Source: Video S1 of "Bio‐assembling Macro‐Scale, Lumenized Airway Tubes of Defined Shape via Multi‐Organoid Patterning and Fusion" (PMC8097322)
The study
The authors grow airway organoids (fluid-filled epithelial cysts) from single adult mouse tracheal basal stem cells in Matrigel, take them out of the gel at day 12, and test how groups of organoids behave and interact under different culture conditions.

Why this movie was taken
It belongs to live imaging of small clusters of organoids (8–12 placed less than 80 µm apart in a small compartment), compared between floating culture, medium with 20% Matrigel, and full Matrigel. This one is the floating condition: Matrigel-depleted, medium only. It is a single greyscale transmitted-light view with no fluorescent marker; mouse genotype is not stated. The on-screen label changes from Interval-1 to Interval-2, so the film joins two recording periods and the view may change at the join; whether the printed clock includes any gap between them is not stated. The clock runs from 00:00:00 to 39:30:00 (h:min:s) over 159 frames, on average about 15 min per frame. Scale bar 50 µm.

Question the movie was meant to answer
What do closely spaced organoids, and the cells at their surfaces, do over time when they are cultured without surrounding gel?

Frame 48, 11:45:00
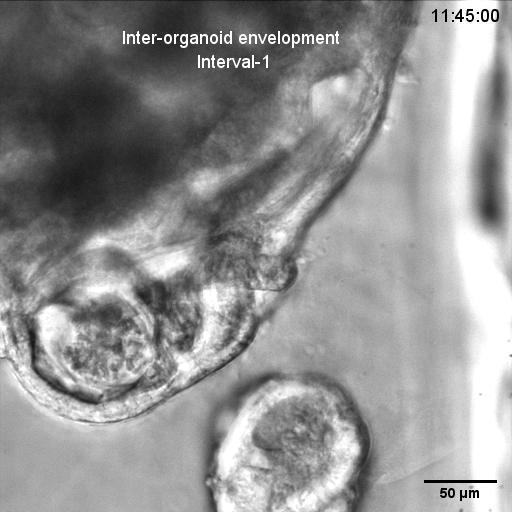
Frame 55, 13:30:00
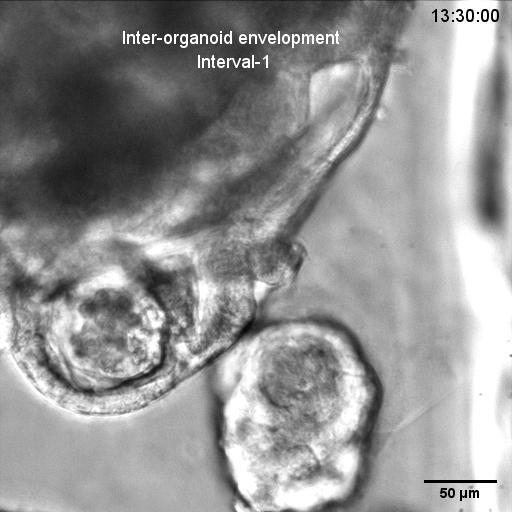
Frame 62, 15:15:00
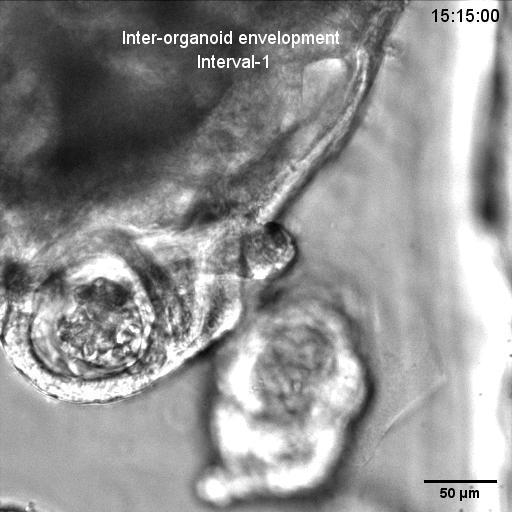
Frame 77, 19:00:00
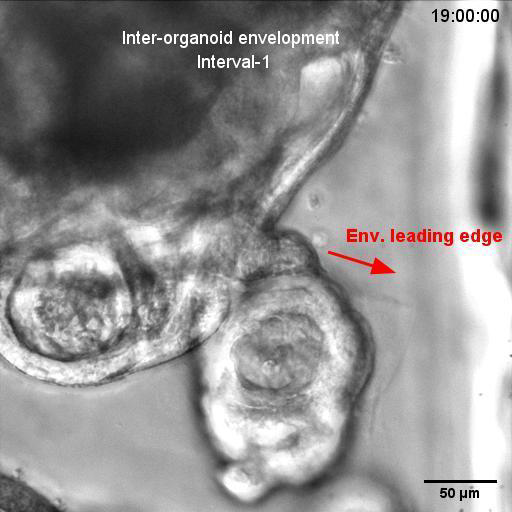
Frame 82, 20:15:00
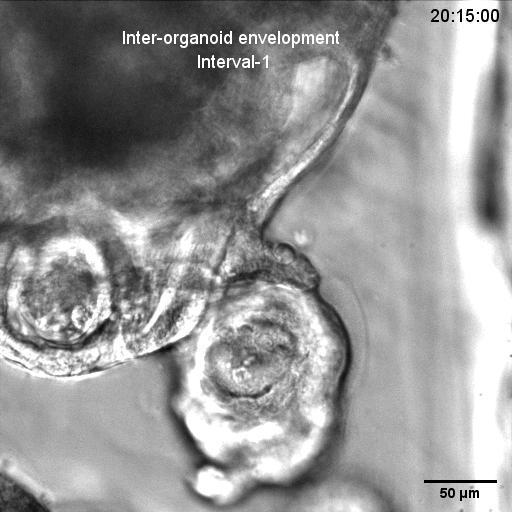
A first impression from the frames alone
The bulge stays rounded in medium and spreads only after it meets a neighbour, then repeats this at the next cyst. Seen: the bulge protrudes from about 11:00 and stays compact through 16:45. It leans toward the third cyst by about 18:00 and spreads over its shoulder by 19:00. At 24:30-24:45 the front is again a blunt lobe with a free end. A fine strand then runs toward the fourth cyst (about 25:00-25:45), and by 27:00 the lobe has become a straight taper ending on that cyst. So one piece of tissue goes twice from rounded to stretched as a new surface comes within reach. Inference: this resembles contact-triggered wetting, with cohesion and cortical tension rounding the tissue until adhesion to a neighbour outweighs them. It would make envelopment an event started by contact, not continuous outward migration. My notes described a general alternation of advance and holding, but not this dependence on contact. Two cycles in one movie are few, and focus changes affect the outline.

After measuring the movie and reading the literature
Blunt tissue lobe waits before covering its neighbour
In one of three bridges along the same edge a blunt lobe of airway tissue stood nearly still for hours, even after the organoids touched, before covering its neighbour; the paper already plots this delay, and in two of four bridges in the movie a fine strand crossed the gap before the tissue did.

The tests that would decide the mechanism, 3D timing of contact, beads and adhesion blocking, cannot be run on this movie, so contact-triggered wetting is neither shown nor excluded.

Airway organoids freed from gel drift together and become wrapped in a shared cell layer. The first reader saw its front stay rounded in medium and spread only on meeting a neighbour, twice. I find that sequence in one of three successive bridges along the right edge.

In that one, a bulge appears at about 11:15 and its edge hardly moves from 12:30 to 15:45. The organoids touch beside it at about 13:15-13:30, and the bulge still waits. Its tip advances from about 16:00, before it visibly meets the third cyst at about 18:15-18:30, when it does flatten into a cap. That last step fits wetting; the early advance does not. The cyst also comes into focus then, so the moment of touching is uncertain.

The second reported cycle starts after a splice from tissue already on a cyst, so it is not a free bulge. A fine strand joins it to the fourth cyst from 24:15, rising from a background of 3-5 to 29 grey levels by 26:00, before the tissue tapers along it. A second strand, on the left, appears at about 24:45 and later thickens. In the first cycle the lines are ambiguous, with four of nine early frames at or near null. In the earliest bridge I find neither a rounded bulge nor a strand, although a very faint strand could be missed. The strand count is therefore two of four bridges in one cluster.

The paper plots this very field: gap closed at 2.5 h, an envelope plateau until about 7.5 h, then growth and passage onward. Its fastest growth comes while the next gap is still open. In gel suspension the delay from contact to envelope is about 11 h, so contact alone does not start spreading. Fig 3 and Fig S1 and S3 add no lobe shape or strand. None of three other movies shows a free bulge.

The nearest opened papers are the source itself, organoid collision and fusion in chick gut, and wetting with a precursor film on flat substrates. I judge the finding to be mostly the source paper's result redescribed. What is left is a strand before two bridges, of unknown nature and untested role.

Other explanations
1. Contact-triggered wetting as the main control of timing, about 0.2. For: cap forms at about the time of apposition. Against: 1 of 3 bridges has the free rounded phase; early tip advance; second lobe already on a cyst.
2. Strand- or veil-guided bridging, about 0.2, can coexist with the others. For: 2 of 4 bridges. Against: absent in the early bridge, ambiguous in cycle 1, where the line first joins the cyst to something on the right and could be debris or residual gel; no marker; the strand may be only a side effect.
3. Focus or rotation of the third cyst contributes, about 0.4. For: sharpness ratio rises in f72-84. Against: the ratio fluctuates (0.72 at f74, 0.95 already at f55), and the sharp lobe edge is static for hours.
4. Hours of maturation after gel removal or contact, whatever the lobe touches, about 0.3. For: delay in this field and the longer one in gel suspension. Against: early bridge fills with little visible delay. Cannot be separated with one field.

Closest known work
PMC8097322 (source, opened): same field; contact, lag, envelope and passage to the next organoid are stated and plotted. Left over: blunt lobe shape in one bridge, strands in two.
PMC6514079 (opened): chick intestinal organoids collide and fuse in Matrigel, blocked by a ROCK inhibitor; same collision-then-fusion, but no envelope lobe or strand in the passages read.
PMC12442610 (opened): breast spheroids wet ligand-coated substrates with a cap, foot and precursor film; same physical idea, on a flat substrate and with force measurements.
PMC5691206 (opened): aggregates spread on fibronectin through a cellular precursor film; same caveat.
PMC4309897 (search abstract only): epithelial closure over non-adherent gaps by contractile cables; different setting.

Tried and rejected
Automatic tracing of the whole lobe: fails below y=255 and after f69 (halo, printed arrow); only row y=245 to f69 kept. Automatic search for the left strand: picks organoid halos, up to 9.8 at f86 with no strand visible; replaced by hand-placed lines with shifted nulls. Hand-placed cycle 1 lines in f50, f52, f56 and f60 are at or near null (f58 8.6, null up to 4.6), so that line is not counted as a strand. The first claim that strands may precede bridges generally was tested on the early bridge and not supported there, so it was narrowed and its probability lowered from 0.25 to 0.18. 3D roundness and contact angle: not measurable in one plane. Literature searches gave no direct match for strand-led organoid bridging, which is weak evidence of absence.

